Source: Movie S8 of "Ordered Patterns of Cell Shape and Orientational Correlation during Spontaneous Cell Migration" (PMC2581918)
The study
The authors film single Dictyostelium discoideum cells moving without chemoattractant or nutrients, in the vegetative (growing) or starved state. They trace the cell outline over time and compare wild-type cells with cells in which PI3K and/or PTEN is inactivated. PTEN is a lipid phosphatase that converts PIP3 to PIP2, opposing PI3K.

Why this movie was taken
It is the starved example of the pten-null mutant (AX-2 background), alongside a vegetative pten-null cell and wild-type cells. Starved cells were kept without nutrients for 6-7 h. It shows one cell in a single panel, by phase contrast with a 20x objective at about 22 °C; there is no fluorescent marker, and grey levels do not report any protein. The paper's shape recordings were taken at 1 frame per second over 500-600 s; this file has 500 frames, but its exact frame interval is not stated. No clock or scale bar is visible in the frames supplied.

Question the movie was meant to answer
How do the outline and position of a starved cell lacking PTEN change over time without external cues?

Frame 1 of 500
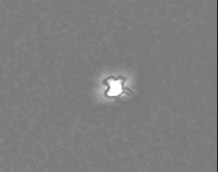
This is a lone Dictyostelium amoeba that crawls by coupling actin-driven pseudopods at its edge to myosin II contraction of its sides and rear. PI3K makes PIP3 at the membrane, where it promotes actin assembly, and PTEN converts it back to PIP2. In wild-type cells studied elsewhere, PTEN sits along the sides and back, helping confine protrusion to a front. Starvation for 6-7 h normally starts the developmental programme, and cells become elongated and polarised, ready for chemotactic aggregation. Here PTEN is missing and no attractant is supplied, so the movie asks whether the cell can still select one front and travel by its own internal dynamics.

At the start the cell has no single obvious axis. Its compact, thick body, bright in phase contrast, extends blunt lobes at several corners with concave edges between them, and a thin forked process reaches out from one side. This fits several sites of protrusion coexisting, as expected if PIP3 is poorly confined, though PIP3 itself is not visible. One still frame cannot show which lobes are growing or retracting; the thin process could be a new projection or a retraction fibre still stuck to the substrate.

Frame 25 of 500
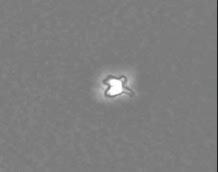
The cell is reshaping its edge in several places at once without travelling: its body stays put over these 24 frames (about 24 s if filmed at 1 frame per second). The lobe next to the side arm swells into a rounded knob on a narrow neck, probably through local actin assembly with cytoplasm flowing in, though a pressure-driven bleb is possible. On the opposite flank, the concavity sharpens into a notch as the lobes on either side stand out more, consistent with myosin II pulling the cortex inward there, though neighbouring protrusion alone could also deepen it.

The arm gains a continuous, tapered outline and a broader base but barely lengthens. The earlier "fork" was probably the two edges of one thin process. Its filling favours a cytoplasm-containing projection over a bare retraction fibre, although a shift in focus could contribute. No lobe yet dominates, so protrusions pointing different ways probably cancel out as net movement.

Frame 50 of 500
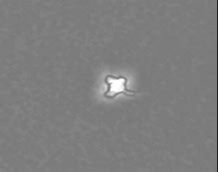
The cell still remodels its corners without travelling, and no front has won: the body stays almost in place while individual lobes change fate within about 25 frames. The knob next to the arm loses its narrow neck as thick cytoplasm fills its base, so it becomes a broad corner of the body. Across the cell, the notch opens into a shallow concavity as the lobe above it pulls back and rounds up. Any contraction there was therefore local and short-lived, not the start of a stable rear. The lobe below keeps its reach but thins and dims, probably as cytoplasm drains toward the body.

The arm first narrows, then from about frame 42 its outer part extends slightly and turns to a new direction, ending in a faint, probably very thin tip. This suggests renewed actin-driven growth at the tip, though sideways swinging of a poorly attached arm could contribute. The body does not follow it. Poorly confined PIP3 could sustain such competition, but this movie cannot show that.

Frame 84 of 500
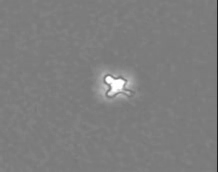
The cell now shifts cytoplasm into the lobe diagonally opposite the arm, while the arm loses ground. That lobe was pulling back at the last note; from about frame 67 it fills into a thick, bright, rounded knob joined by a slight neck. Cortical contraction elsewhere could be squeezing cytoplasm into it, with or without local actin assembly. The gradual filling argues against a single abrupt bleb, and part of the brightening may mean that the lobe is lifting off the substrate.

The arm's tip splits into short, fine branches around frames 61-67. The longer one then withdraws, leaving a shorter, blunter arm bent toward the neighbouring lower lobe. Its tip growth was therefore brief and probably failed to gain lasting adhesion. The corner nearest the arm becomes angular, as if its cortex is under tension.

The body still does not travel. Filling one lobe as the arm shortens could be an early bias in polarity, but no front has yet pulled the cell along.

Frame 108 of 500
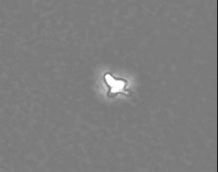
The early bias toward the lobe opposite the arm has strengthened, and the cell is beginning to form a long axis. By about frame 96 that lobe has lost its neck and become a thick, tapered extension of the body, and its tip then advances only slightly. A wide cytoplasmic connection favours a growing pseudopod over a pinched bleb, probably combining actin assembly at the tip with cytoplasm pushed in by cortical contraction elsewhere.

The opposite side is emptying. Thick cytoplasm withdraws from the lower lobe, leaving a dim, thin foot whose edge hardly moves, so it probably remains attached to the substrate; a thin actin-rich sheet would look similar. The arm shortens modestly and its tip fades. The angular corner near the arm becomes rounder, so any tension there was short-lived.

These changes resemble a front and a rear being sorted out without PTEN or an external cue, but the body has barely moved, probably held by the remaining attachments.

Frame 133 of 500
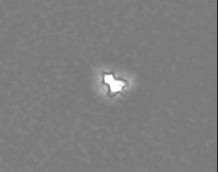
The cell is dismantling the old arm, while its candidate front widens instead of advancing. The arm thins into a faint strand by about frame 121 and is nearly gone by frame 133, with its cytoplasm probably drawn back by cortical contraction as its adhesion fails. This supports the earlier idea that this side is losing out. The lower foot also narrows to a point, but its end stays in place, as expected of an attachment under tension.

From about frame 121 the rounded tip of the opposite lobe flattens, and by frame 133 it has two distinct corners above a sharper flank concavity. Actin assembly has probably shifted from the tip's centre to its edges, as in the pseudopod splitting known from other Dictyostelium cells, although uneven cortical tension could also square it off. The polarity bias persists, but the front is now divided and the body still barely moves, so losing the arm has not been enough to release the cell.

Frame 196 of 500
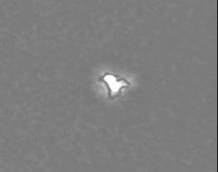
The cell has not kept the front-rear axis it seemed to be building; it settles into three competing arms and still does not travel. The candidate front first tries one of its two corners: the outer one extends as a small, bright point around frames 138-148. It then merges back, and by about frame 160 both corners are gone and the front is one rounded knob. The split was short-lived and neither half became a lasting pseudopod. From about frame 154 the corner nearest the old arm narrows into a tapered point with concave flanks, thinning as it reaches slightly outward. Actin growth at its tip could do this, but so could cortical contraction beside an anchored tip.

The lower foot refills into a blunt lobe by frames 175-185, then broadens with a dim, thin margin. This corrects my reading of that side as an emptying rear: cytoplasm can flow back into it. By frame 196 the knob also puts out a short, thin side projection, probably a new actin-driven one. Without PTEN, poorly confined PIP3 may keep several edges excitable, but starved wild-type cells are needed for comparison.

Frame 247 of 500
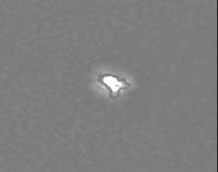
The cell draws cytoplasm out of two of its three arms and back into the body, but still does not travel. The lower lobe changes most. Its thick contents withdraw by about frame 221, and from frame 230 only a dim, narrow, rounded stub remains, its end almost in place. Cortical contraction at its sides, probably by myosin II, could squeeze the lobe while adhesion holds its tip. This lobe has now emptied, refilled and emptied again, so its role reverses without becoming a lasting rear.

The point near the old arm also thins, becoming a fine spike by frames 230-247, which suggests retraction around an anchored tip more than fresh growth. The knob's side projection is absorbed by about frame 221, but a thin, dim edge spreads from the same end again by frames 240-247, so this end is still active. The knob and body merge into a thicker oblong. This gives a clearer long axis, but no end advances appreciably, so elongation here is not yet migration.

Inside the body, at the base of the spike, a small dim spot is faint around frames 208-221, fades, and is distinct from about frame 241. It could be a vacuole or a locally thinner patch.

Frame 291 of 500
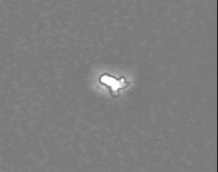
The cell smooths one end and stays active at the other, but still does not travel. At the end opposite the spike, the thin edge divides into two small points around frames 254-262, which disappear by frame 269. Thick cytoplasm fills the end, and by frame 291 it is a rounded cylinder with straight flanks. Its outer limit hardly advances, so withdrawal of thin, probably actin-rich edges plus cortical tension explains this better than a pushing pseudopod. A smooth, thick end could equally be a future rear.

The spike's side is less settled. A small point sprouts from its shoulder around frames 254-262, blunts, then returns by frames 284-291 as a bright, rounded bud, by actin-driven outgrowth or a small pressure-driven bleb. The spike and lower stub nearly hold their ends, consistent with lasting attachments.

The dim internal spot is lost over about frames 251-253, returns in the same place from about frame 269, and is lost again by about frame 289, as a new dim patch opens at the bud's base. Slow return and abrupt loss, about 35 frames apart, favour a contractile vacuole that fills and discharges. In other Dictyostelium cells placed in water, single vacuoles have been seen to fill and expel within about 40-70 s (PMC7262877). Changing cell thickness remains possible.

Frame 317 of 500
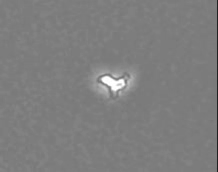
The cell moves its activity on the spike's side into the neighbouring bud and still does not travel. By about frame 304 a thin, dim process grows from the bud's outer edge, and by frame 317 it ends in a faint, hooked tip. This sustained, thin outgrowth favours actin-driven extension over a bleb. The spike meanwhile shortens and is gone by about frame 313, so its attachment was not lasting as I had suggested.

The dim patch at the bud's base becomes a distinct round spot by about frames 295-301, then stretches into a slit by frame 313 while thick cytoplasm fills the area around it. A vacuole or a thin patch between the bud and the body could look like this; it lies nearer the edge than the spot lost earlier, so the two need not be the same structure. Released spike contents may contribute to the filling, but most probably flows from the body.

The opposite end does not remain smooth: from about frame 308 it sharpens into a thin, slightly protruding corner, which weakens the idea that it was becoming a rear. The lower stub narrows while keeping its reach, so it probably still anchors the cell. With thin edges active at both ends, polarity remains unresolved.

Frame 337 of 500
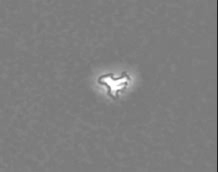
The cell redistributes cytoplasm from its formerly smooth end toward the hooked process and lower stub, but still does not travel. The smooth end thins and tapers by about frame 327, then blunts with its limit almost unchanged. A small corner rises on its upper flank from about frame 327, probably a new actin-driven projection, and deepens the concavity beside it.

The hooked process widens into a broad, angular edge, and thick cytoplasm follows into it by frames 334-337. This order fits a thin actin-rich sheet forming first and contents flowing in afterward, as in a pseudopod. The dim slit lengthens toward the cell margin over the same frames, dividing this side into two prongs. It was therefore more likely a thin cleft between lobes than a vacuole.

The lower stub refills behind a nearly fixed, pointed tip, so it remains a reversible reservoir of cytoplasm rather than a committed rear. Several edges still compete without PTEN.

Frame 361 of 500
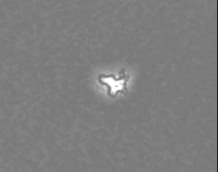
The cell now concentrates protrusion along the former hooked side, but in several directions at once, so it still does not travel. From about frame 341 the hooked process redirects, its corner rising into a narrow spike that widens by frames 353-361 into a dim, triangular projection. Thick cytoplasm does not follow and even draws back from its base, so this is probably a thin actin-rich sheet rather than a filled pseudopod. By frame 361 the lower prong also puts out fine processes, pointing away from that projection.

The cleft between the prongs shortens from its inner end from about frame 347, probably as the lobes merge there, but its outer part remains at the cell edge. Around frames 357-361 a separate small dark spot appears deeper in the body, close to where the earlier spot came and went. A refilling contractile vacuole is plausible; fluid trapped as the cleft closes, as in macropinocytosis, is possible but unproven here.

The lower stub loses its pointed tip and becomes a rounded, filled lobe that pulls back slightly, so its anchor has probably weakened. The opposite end stays blunt and nearly fixed, and its flank corner becomes blunter without quite disappearing.

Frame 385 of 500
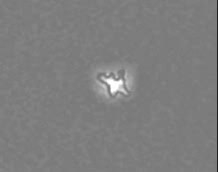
The cell consolidates its scattered fine processes into a few distinct arms, but these point different ways and it still does not travel. The lower prong gains most: its fine processes give way to one tapered arm by about frame 373, which then lengthens with cytoplasm inside it. Actin-driven growth followed by inflow fits this sequence. The upper projection stays dim and becomes more compact, so it remains a thin sheet that the body does not enter. The small processes beside it withdraw by about frame 377. The last of the cleft at the cell edge fades over about frames 373-381, and the flank between the two arms smooths into a taut edge, probably through cortical tension between attached tips.

The formerly blunt opposite end thins as its contents draw back, while its tip holds or reaches slightly outward. From about frame 369 the blunted corner on its upper flank sharpens again between two concavities. The dark internal spot disappears by about frame 365, well before the cleft has gone, so closure of the cleft does not explain its loss; a discharging vacuole, or one leaving focus, fits better.

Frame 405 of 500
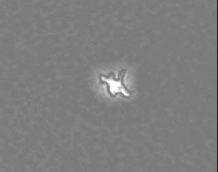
The cell is now feeding cytoplasm into its lower prong, which gains most, but competing arms persist and the body still does not travel. The prong fills with thick contents by frames 392-395, its tip reaching only slightly farther, and from about frame 402 it sends a fine process from that tip. Inflow followed by new thin outgrowth suggests that actin assembly restarts at the end of an already filled arm.

The upper projection narrows from a dim triangle into a slender finger, with a lighter interior between two distinct edges from about frame 395. Some cytoplasm has probably entered it, so it is no longer just the thin sheet I described. The opposite end also refills and broadens while its tip draws back slightly, reversing its recent thinning.

A small dim spot appears near the prong's base by about frame 395; a vacuole or a local thin patch could produce it. The cell is elongating between two filled ends, but neither yet behaves as a rear.

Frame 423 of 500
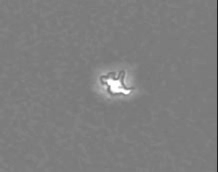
The cell drains cytoplasm from the end opposite the prong while the prong stays filled, which tilts its contents toward one side, but the body still does not travel. Between frames 405 and 414 the thick contents withdraw from that opposite end, leaving a dim, rounded lobe whose tip hardly moves. Cortical contraction with the tip still attached could do this. The refilling seen in the last note was therefore brief, and past reversals argue against calling this end a rear.

The former lower stub flattens into the body as the concavity beside the prong fills, so that lobe is being absorbed. The prong thickens and swings slightly outward, and its fine tip process persists and lengthens a little, probably through continued actin assembly. The dim spot near its base stretches into a short slit, which fits a thin cleft better than a round vacuole. The slender finger persists but shortens slightly without filling with thick cytoplasm.

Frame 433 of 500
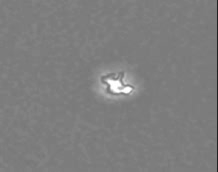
The cell pushes cytoplasm into the end of its lower prong, swelling it from a tapered arm into a broad, angular head. Most of this comes as one abrupt step between frames 425 and 426, the largest step in outline of the recording, with slower rounding afterward. The head expands mainly toward the finger and takes in the base of the fine tip process, but its outer limit hardly advances. If the frames are evenly spaced, such a sudden bulge suits a pressure-driven bleb, or a flank suddenly giving way to inflow, better than gradual actin-driven outgrowth. Contraction elsewhere probably supplies the pressure.

The dim slit at the prong's base widens into a patch from about frame 428, leaving a narrower thick connection to the body. Local thinning between body and head could explain this, though a vacuole is again possible, so I would not insist on a cleft.

The finger shortens and narrows, and the opposite lobe thins to a blunter, flatter edge, so both are losing contents. The bias toward the prong strengthens, but the body still does not follow it.

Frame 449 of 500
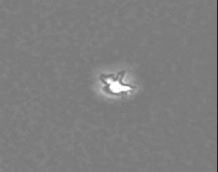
The cell pulls cytoplasm back out of the prong's head, so the bias toward that side weakens and the body still does not travel. From about frame 438 the head's lower edge withdraws, and by frame 449 the prong is a tapered arm with fine processes beneath it and at its tip. Their position along a retreating edge suggests retraction fibres still stuck to the substrate, though new filopodia are possible.

The dim patch at the prong's base becomes a compact, round spot by about frames 441-444, then vanishes between frames 446 and 449. Rounding followed by quick loss favours a vacuole, perhaps a contractile vacuole discharging, over the thin patch I preferred, but inflowing thick cytoplasm could also hide it.

Across the cell, the opposite lobe regains a small thick bead as a notch deepens beside it, and a dim point emerges from the lower flank. The finger lengthens slightly. Contents again shift between arms without settling a front.

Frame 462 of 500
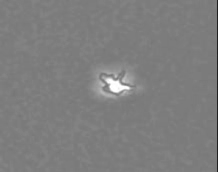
The cell clears the underside of its prong and sends cytoplasm back into the opposite lobe, but the body still does not travel. The fine processes beneath the prong shrink from about frame 453 and are nearly gone by frame 458, leaving a smooth, concave edge that ends at an angular corner of the body. Loss without any new outgrowth supports retraction fibres detaching or being absorbed, rather than new filopodia. The taut edge probably reflects cortical tension between the corner and the prong's attached tip; the prong narrows while its thin tip keeps its reach.

Across the cell, the isolated bead joins the body through a widening thick bridge from about frame 455, and the lobe's end becomes rounder without advancing. This favours inflow into an existing lobe over a pushing front. The dim point on the lower flank broadens into a thin, triangular projection that thick contents do not enter, perhaps an actin-rich sheet. The finger narrows, so its contents have probably drained again.

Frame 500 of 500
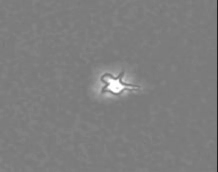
The cell drains its long prong and gathers thick cytoplasm into a compact body, ending with several arms and still no front. Thick contents leave the prong by about frame 468. A flared knob then forms at its tip and persists to about frame 487, perhaps a brief actin-driven outgrowth or a pressure-driven bleb, before the prong becomes a slender process reaching slightly farther by frames 490-493. Tip growth thus continues a little without the body following.

The opposite lobe fills and sharpens to a point by frames 475-481, then rounds as its contents partly withdraw, so that inflow was reversible too. The finger shortens and thins after about frame 481, while the lower triangular projection rounds, then sharpens again by frames 494-500. The dim spot in the body returns from about frame 465, near where it vanished some 18 frames earlier, which again favours a refilling contractile vacuole.

Across this recording, the cell remodels constantly but hardly travels: its body never strays more than about 0.4 of its own diameter from the start. Three starved wild-type cells in companion movies each crossed several times that diameter in 300 frames. Losing PTEN leaves protrusion active; poor PIP3 confinement could explain the lack of coordination, but one unlabelled cell cannot prove it.

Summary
A Dictyostelium amoeba migrates when actin-driven protrusion at one edge is coordinated with myosin II contraction and adhesion release elsewhere. This starved pten-null cell keeps remodelling its edge but never sustains that coordination. Over 500 frames (about 500 s if filmed at 1 frame per second) its body never strays more than about 0.4 of its own diameter from the start. It starts compact and multi-lobed with one side arm (frame 1). The arm is nearly gone by frame 133, while the opposite lobe fills as a candidate front, then squares off and rounds again by about frame 160 without advancing. The lower lobe empties, refills (175-185) and empties again (221-230). From about frame 304 activity moves to the other side: a hooked process grows, several edges protrude by 361, and a prong fills and swells (392-433), partly in one abrupt step at 425-426. The prong then drains, ending as a slender process beside other arms (468-500). Probably, contraction moves cytoplasm between lobes while attached tips resist travel.

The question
The outline changes continually and reversibly, through lobes, spikes and thin arms, while the cell's position hardly changes. Elongation appears (about frames 96-154, 247-317 and 405-462, with the body up to about twice as long as wide) but does not become a lasting front-rear axis or carry the body along. Frames 1, 133, 317, 423 and 500 show this directly: different arms surround a body in nearly the same place. The movie answers the descriptive question clearly for this cell. In companion movies, three starved wild-type cells each travelled more than six times this cell's diameter in 300 frames, while a vegetative pten-null cell strayed only about 1.2 of its own diameters in 500. These are chosen examples, so they fit a role for PTEN in turning protrusion into travel without proving it. There is also no PIP3 marker, and speeds need a scale and confirmed frame interval.

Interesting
First, lobes fill and empty while their tips barely move (lower lobe, 175-230; opposite lobe, 405-481). Contraction may drive cytoplasm between anchored lobes, uncoupling flow from migration. I am confident of the exchange, less of its cause. Imaging myosin II with adhesion by interference reflection microscopy, and inhibiting myosin, would test it.

Second, an arm recurs on much the same side: the initial arm disappears by frame 133, and a prong grows there from about 373. This could be a persistent cortical or adhesive bias, or chance; confidence is low. Mapping protrusion directions in many cells, with PIP3 and F-actin reporters, would test it.

Third, a dim spot comes and goes in nearly the same part of the body: it is lost around frames 251-253, regrows and is lost again by 289, appears briefly at 357-365, vanishes over 446-449, and is back by about 465. Repeated slow return and quick loss favour a contractile vacuole, with moderate confidence; other Dictyostelium vacuoles have been seen to fill and expel within about 40-70 s in water (PMC7262877). Macropinosomes or thickness changes are alternatives, and the long slit of frames 313-347 was more likely a cleft. A dajumin-GFP marker, fluid dextran and altered osmolarity would separate them.

